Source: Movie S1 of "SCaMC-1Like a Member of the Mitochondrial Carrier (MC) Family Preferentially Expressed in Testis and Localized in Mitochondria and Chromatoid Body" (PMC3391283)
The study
The authors describe SCaMC-1L, which by sequence resembles carriers that exchange ATP-Mg and phosphate across the inner mitochondrial membrane. They ask where the protein is located in cells, and express it in cell lines that lack their own SCaMC-1L to see what its sequence alone does.

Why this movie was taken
It follows the protein over time in living cells, alongside images of fixed cells. COS-7 cells on glass were transiently transfected with full-length mouse SCaMC-1L (amino acids 1–473) fused at its C-terminus to EGFP. Left panel: fluorescence, shown in grey, taken to be SCaMC-1L-EGFP. Right panel: transmitted light (looks like phase contrast), apparently the same field. The panels are not labelled. No mitochondrial or nuclear marker is mentioned. Wide-field microscope, ×40 objective, 37 °C. One image every 15 min for 7 h according to the caption; the file has 27 frames (about 6.5 h at that interval). No clock is printed, and the time after transfection at which filming began is not given. Scale bar 20 µm in each panel.

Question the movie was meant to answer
How do the amount and distribution of SCaMC-1L-EGFP in a cell change, if at all, over several hours?

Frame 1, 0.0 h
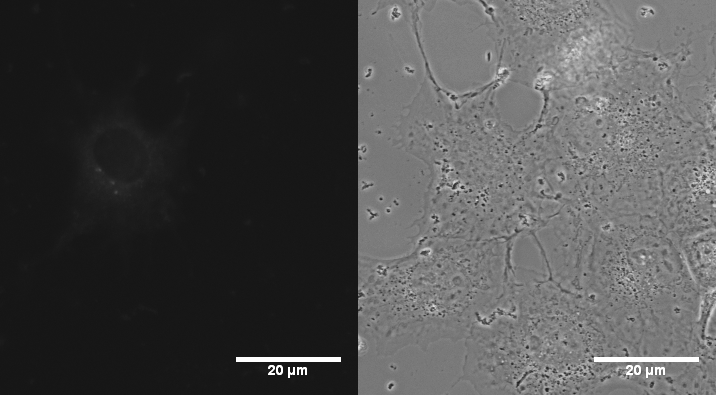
These flat, well-spread COS-7 cells lack their own SCaMC-1L, so any EGFP signal should come from the transfected plasmid. Its mRNA is translated on cytosolic ribosomes, and EGFP must fold and mature before it fluoresces, so brightness reports accumulated protein with a delay. From other work, mitochondrial carriers are kept soluble by chaperones, recognised by outer-membrane receptors and inserted into the inner membrane by the TIM22 complex. SCaMC proteins also carry an N-terminal calcium-binding domain, thought to face the intermembrane space. The experiment asks whether SCaMC-1L follows that route, and whether its location holds as its amount rises.

At the start, one cell is probably just beginning to express the fusion protein: its signal barely exceeds background, while its neighbours, visible in transmitted light, are essentially dark and presumably untransfected or not yet expressing. The weak signal surrounds the nucleus and fades toward the thin periphery, leaving the nucleus itself dark, so the protein is cytoplasmic. I cannot yet resolve mitochondrial threads; mitochondria, ER or diffuse cytosolic protein in the thicker perinuclear region could all give this haze, and part of it may be autofluorescence. Three brighter puncta beside the nucleus could be lysosomes, small aggregates or early clusters of fusion protein.

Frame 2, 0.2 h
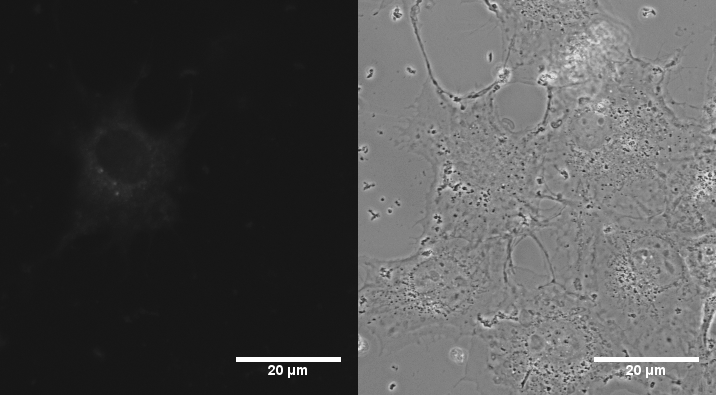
The expressing cell is probably already adding SCaMC-1L-EGFP. Its whole-cell signal rises by about 30% in these 15 minutes, from a very low base, while fluorescent debris on the glass hardly changes. Protein translated earlier can keep this up as its EGFP matures. The perinuclear signal also looks grainier, with faint specks around the still-dark nucleus. That could be the first protein collecting on organelles or in small aggregates, but the transmitted-light focus also shifted (neighbouring nuclei and nucleoli are now sharper), which could produce the same graininess. The three brighter puncta keep their places beside the nucleus, so they are lasting structures rather than noise, though still unidentified.

The cells are alive and active: their phase-dark granules, probably a mix of lysosomes, other vesicles and lipid droplets, have rearranged, consistent with transport along microtubules. The sheet's overall layout holds, while a small curled membrane fold, probably a ruffle, appears at the edge of the rounded gap beside the expressing cell. No neighbour has clearly switched on expression.

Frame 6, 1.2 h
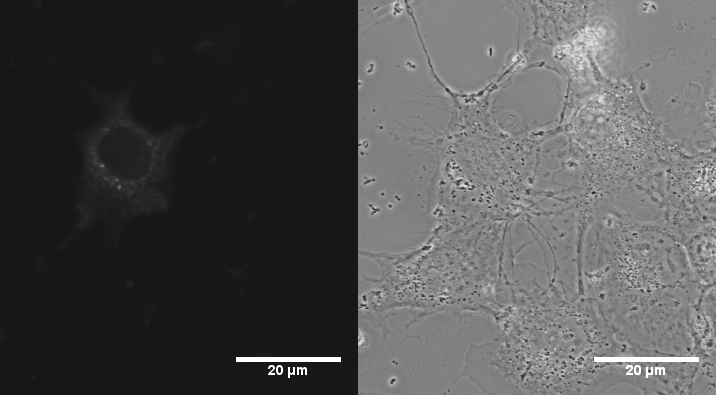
The expressing cell is drawing in its thin margin while SCaMC-1L-EGFP becomes more granular around its nucleus. Spike-like retraction fibres now stand where a flat lamella lay, and its fluorescent body tapers into narrower arms. Untransfected neighbours retract too, opening gaps and leaving fibres on the glass, so the fusion protein is unlikely to be the cause. Actomyosin tension exceeding adhesion, perhaps under imaging stress, is my guess.

The perinuclear zone is brighter, but the whole cell gains only about 12%, no more than fixed debris gains as focus changes. Protein gathered in by retraction, rather than much new protein, can explain the local brightening. More small puncta now ring the sharply dark nucleus, and the brighter ones beside it persist. This favours discrete structures, organelles or small aggregates, over purely diffuse protein, but no mitochondrial threads are resolved.

The curled fold I called a ruffle has stayed in place as rings while the gap widened, so it is more likely a membrane remnant on the glass.

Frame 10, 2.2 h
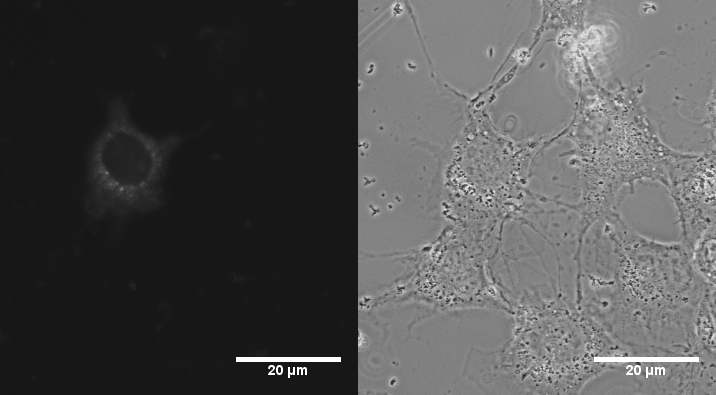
The expressing cell keeps contracting, and its cytoplasm gathers more tightly around the nucleus. SCaMC-1L-EGFP is concentrated by this more than it is added to: the cell's footprint shrinks by roughly a quarter and the perinuclear zone brightens by about as much, yet the whole-cell signal dips slightly and returns to where it was at 1.2 h. Any synthesis in this hour is therefore slow or offset by loss. The rim becomes more speckled while the lower margin and arms narrow. The nucleus stays dark and no mitochondrial threads are resolved, so the mitochondrial route is still untested here.

The cell's phase-dark granules stay crowded in a crescent beside the nucleus, now more compact, with the brightest puncta along its inner edge. Autofluorescent lysosomes or fusion protein in lysosomes are possible for those few spots, though the match is only approximate.

Dark neighbours are under tension too. Between 1.5 and 1.8 h a hole opens abruptly in the thin cytoplasm or contacts between them, then widens with smooth, concave edges, as expected when contractile cortex pulls between remaining adhesions. No neighbour has switched on detectable expression.

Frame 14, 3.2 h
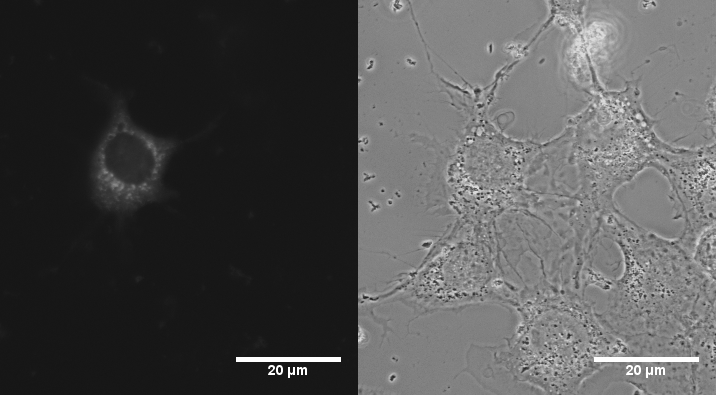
The expressing cell now adds SCaMC-1L-EGFP in earnest. Its whole-cell signal climbs by about half in this hour while its footprint stays the same size and debris on the glass does not brighten, so new protein, not just thicker cytoplasm, drives the rise. The fine speckle resolves into many short, rounded or rod-like bodies around the nucleus, densest where the first puncta lay, and these brighten somewhat more than the haze.

Short, perinuclear mitochondria would fit, with import concentrating the protein. Small aggregates of protein that failed to import would fit as well: yeast can hold mitochondrial precursors in cytosolic granules (PMC10068336). Without a mitochondrial marker neither is excluded. Bodies this numerous make my lysosome idea less suitable for the main signal. The remaining haze could be unimported protein or out-of-focus bodies.

A small dark spot at the upper pole excludes the fusion protein and matches a phase-bright vesicle, probably a vacuole. Among the dark neighbours, a second gap rounds open under tension, and a large cell gathers phase-bright vesicles along its edge, perhaps a stress response. None begins detectable expression.

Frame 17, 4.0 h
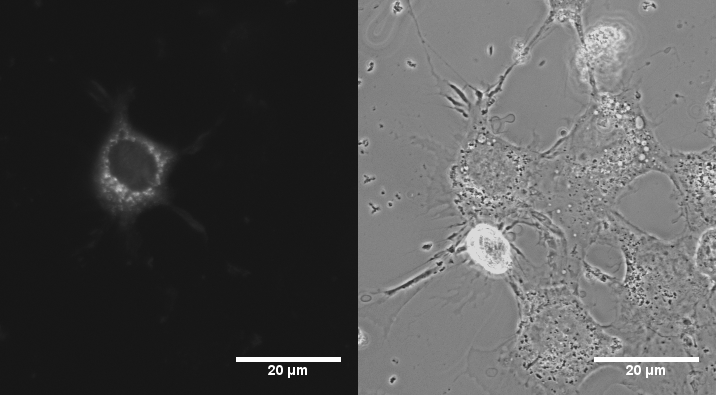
The dark cell just below the expressing one detaches from its flat state and rounds up within about half an hour: it is still spread, though contracting, at 3.5 h, rimmed by 3.7 h and a compact, strongly refractile body by 4.0 h, tethered by retraction fibres. Mitotic rounding is one explanation, but interphase cells that lose adhesion round up and leave retraction fibres in a superficially similar way (PMC10165398). No chromosomes are resolved and no blebs are obvious, so mitosis, detachment and early death all remain open.

SCaMC-1L-EGFP keeps accumulating quickly: the whole cell gains nearly 40% in these 45 minutes. The perinuclear bodies, mainly below the nucleus, stand out more clearly, but the haze rises with them, so mitochondria and aggregates remain equally possible. As the rounding cell pulls away, the expressing cell's lower margin gathers into a thin arm that matches phase-dark strands beside the new gap. The arm's faint, largely even signal may be unimported protein or unresolved organelles. The rounded cell shows no detectable expression.

In the large vesicle-rich neighbour, two of the phase-bright vesicles meet and merge into one larger vacuole.

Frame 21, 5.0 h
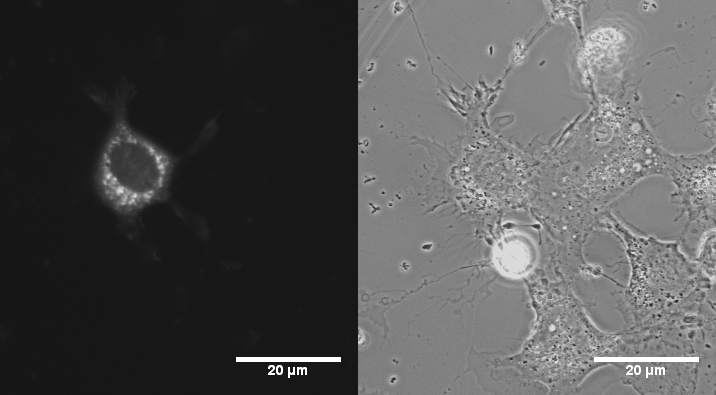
The expressing cell keeps making SCaMC-1L-EGFP: its whole signal rises by about a quarter in this hour, somewhat more slowly than before. The same perinuclear bodies brighten, and more become distinct along the nucleus's flank by 5.0 h. They keep a nearly constant share of the signal, because haze and arms brighten in step. The thin arms hold an even signal without clear bodies, so part of the protein probably remains dispersed in the cytoplasm. Import into crowded mitochondria with an unimported remainder, or aggregates beside a soluble pool, would both look like this. The nucleus stays dark. The lower arm's phase-dark strands fade and its signal broadens, so it may be flattening again as its neighbour withdraws.

That rounded neighbour becomes a near-perfect sphere by 4.5 h, then shifts away while its thick tethers thin into fibres. It shows no furrow, daughters or obvious blebs. Its body is no wider than the expressing cell's flat nucleus, which seems small for a mitotic cell, since these usually swell by 10–30% (PMC7423972). Shrinkage during detachment or death therefore gains weight, though its volume is not measured. Among the dark cells, tension draws the bridge between two gaps into a thin strand.

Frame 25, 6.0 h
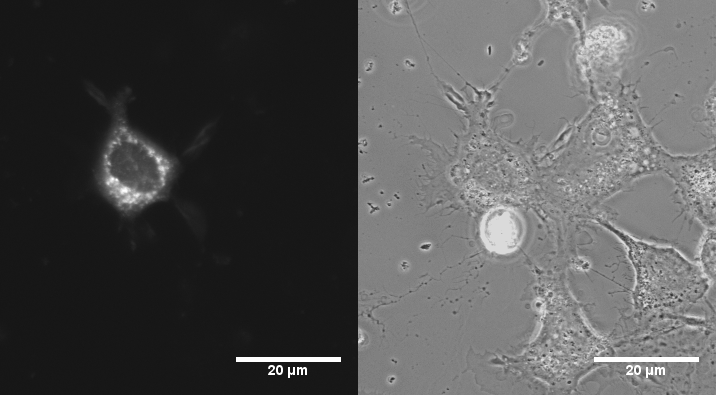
The expressing cell continues to accumulate SCaMC-1L-EGFP without slowing: its whole signal gains more than a quarter again, faster in the second half of this hour, while debris fixed to the glass and the dark cells stay as dim as before. The signal is strongest below the nucleus, where the bodies now run together. Crowding, growth or a focus change could all blur them into one another. The arms are faint beside the cell body but brighten roughly in step with it, so a dispersed pool grows alongside the bodies. The nucleus stays dark. Crowded mitochondria and coalescing aggregates both remain possible.

The rounded neighbour loses its beaded upper tethers between 5.5 and 6.0 h and moves back to lie against the expressing cell's lower margin, probably pulled or drifting as anchorage fails. It is slightly oval but unfurrowed about two hours after rounding. Ordinary mitosis is now less likely; mitotic arrest, detachment or death gain weight, although no blebs appear.

Tension keeps opening the dark sheet: the gap beside the granular cell widens, and that cell's attachment to its neighbours is drawn into a tapering tail. None of these cells begins detectable expression.

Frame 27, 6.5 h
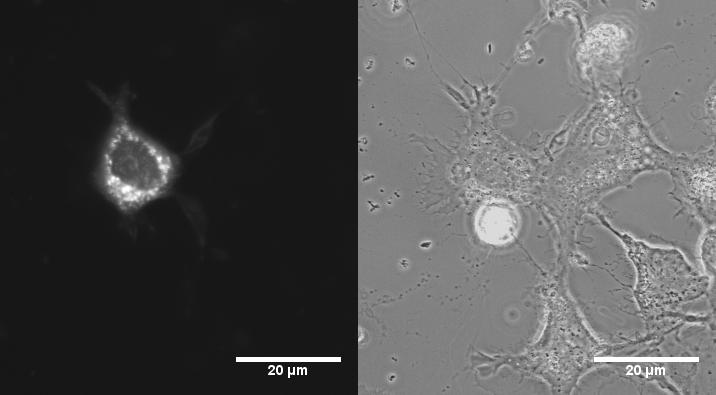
The expressing cell ends the movie still accumulating SCaMC-1L-EGFP: its whole signal grows by about 14% in this last half hour, with no plateau. The bodies crowd below the nucleus and increasingly fuse into one bright mass at this resolution. The arms, though sharper in outline, hold only weak signal without bodies. Faint patches across the otherwise dark nucleus are probably bodies above or below it. Since about 1.8 h the cell's signal has grown roughly fourfold. Discrete bodies took an increasing share of it until about 3.2 h; after that bodies and haze rose together. Mitochondria filling with protein beside an unimported pool would fit, and so would growing perinuclear aggregates. One cell without a marker cannot separate them.

The rounded neighbour remains spherical and unfurrowed about 2.5 h after rounding. Its long beaded fibres on the free side break into scattered remnants, while one tether still links it to the cell below, so failing anchorage is clear but arrest, detachment and early death remain unresolved. That lower cell is also contracting: its neck narrows and its outer lamella collapses into a dark, spiky tail. No dark cell has begun detectable expression.

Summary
SCaMC-1L-EGFP made from the plasmid on cytosolic ribosomes should, if its carrier sequence works, be imported into mitochondria. At 0.0 h one COS-7 cell shows a faint haze around a dark nucleus, with three brighter puncta. By 1.2 h the signal is grainier, and by 3.2 h much of it lies in many short perinuclear bodies. These brighten to the end, crowding and partly merging below the nucleus by 6.0–6.5 h. The nucleus stays largely dark, and the arms hold weak, even signal without bodies.

The whole cell's signal rises early, is nearly level from about 0.5 to 2.2 h, then climbs without a plateau to 6.5 h, about fourfold above its level at 1.8 h. Fluorescent debris on the glass stays constant meanwhile, so this is accumulating protein. The expressing cell contracts mostly before 2.2 h, which gathers protein around the nucleus. Its non-expressing neighbours also retract and gaps open between them, so the fusion protein need not be the cause. One neighbour rounds up between 3.5 and 4.0 h and stays round without dividing.

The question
The movie answers this for amount and pattern in one cell. The amount rises about fourfold from 1.8 to 6.5 h. The pattern changes from haze (0.0 h) to granules (1.2 h), then to distinct bodies (3.2 h) that brighten and crowd near the nucleus (5.0–6.5 h). Bodies take an increasing share of the signal until about 3.2 h; afterwards bodies, haze and arms brighten together, so a dispersed pool persists. The compartment is unproven: bulky, merging bodies and the absence of threads fit clumped mitochondria or protein aggregates equally well, and early protein may already have been on unresolved organelles. With one cell and no marker, the movie cannot show how general this is.

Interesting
First, the bodies crowd beside the nucleus, with none visible in the arms, whereas COS-7 mitochondria usually form threads reaching outward. Overexpressed carrier may clump mitochondria, or protein that fails to import may aggregate. Other GFP fusion proteins form microtubule-dependent perinuclear aggregates in COS-7 cells (PMC1090566), and yeast can hold mitochondrial precursors in cytosolic granules (PMC10068336). Contraction could also gather organelles, yet the bodies keep brightening after most of it is over. A mitochondrial dye, EGFP-tagged control carriers, aggregate markers such as ubiquitin or vimentin, and nocodazole would separate these.

Second, accumulation comes in two phases: nearly level to about 2.2 h, then a sustained rise. Expression may switch to a higher rate, or protein sheltered in the bodies may escape degradation. The rise is clear, its cause a guess. Cycloheximide or proteasome inhibition, with a co-expressed volume marker, would test this.

Third, non-expressing cells contract too; one fills with phase-bright vacuoles, two of which merge by 4.0 h, and another stays round for about 2.5 h without a furrow. That sphere is no wider than a neighbour's flat nucleus, which favours shrinkage or detachment over mitosis, though arrest is not excluded. Light or culture stress could explain all of it, but nothing here reports the cause. Untransfected cells filmed with and without excitation light, plus chromatin and viability dyes, would distinguish these.

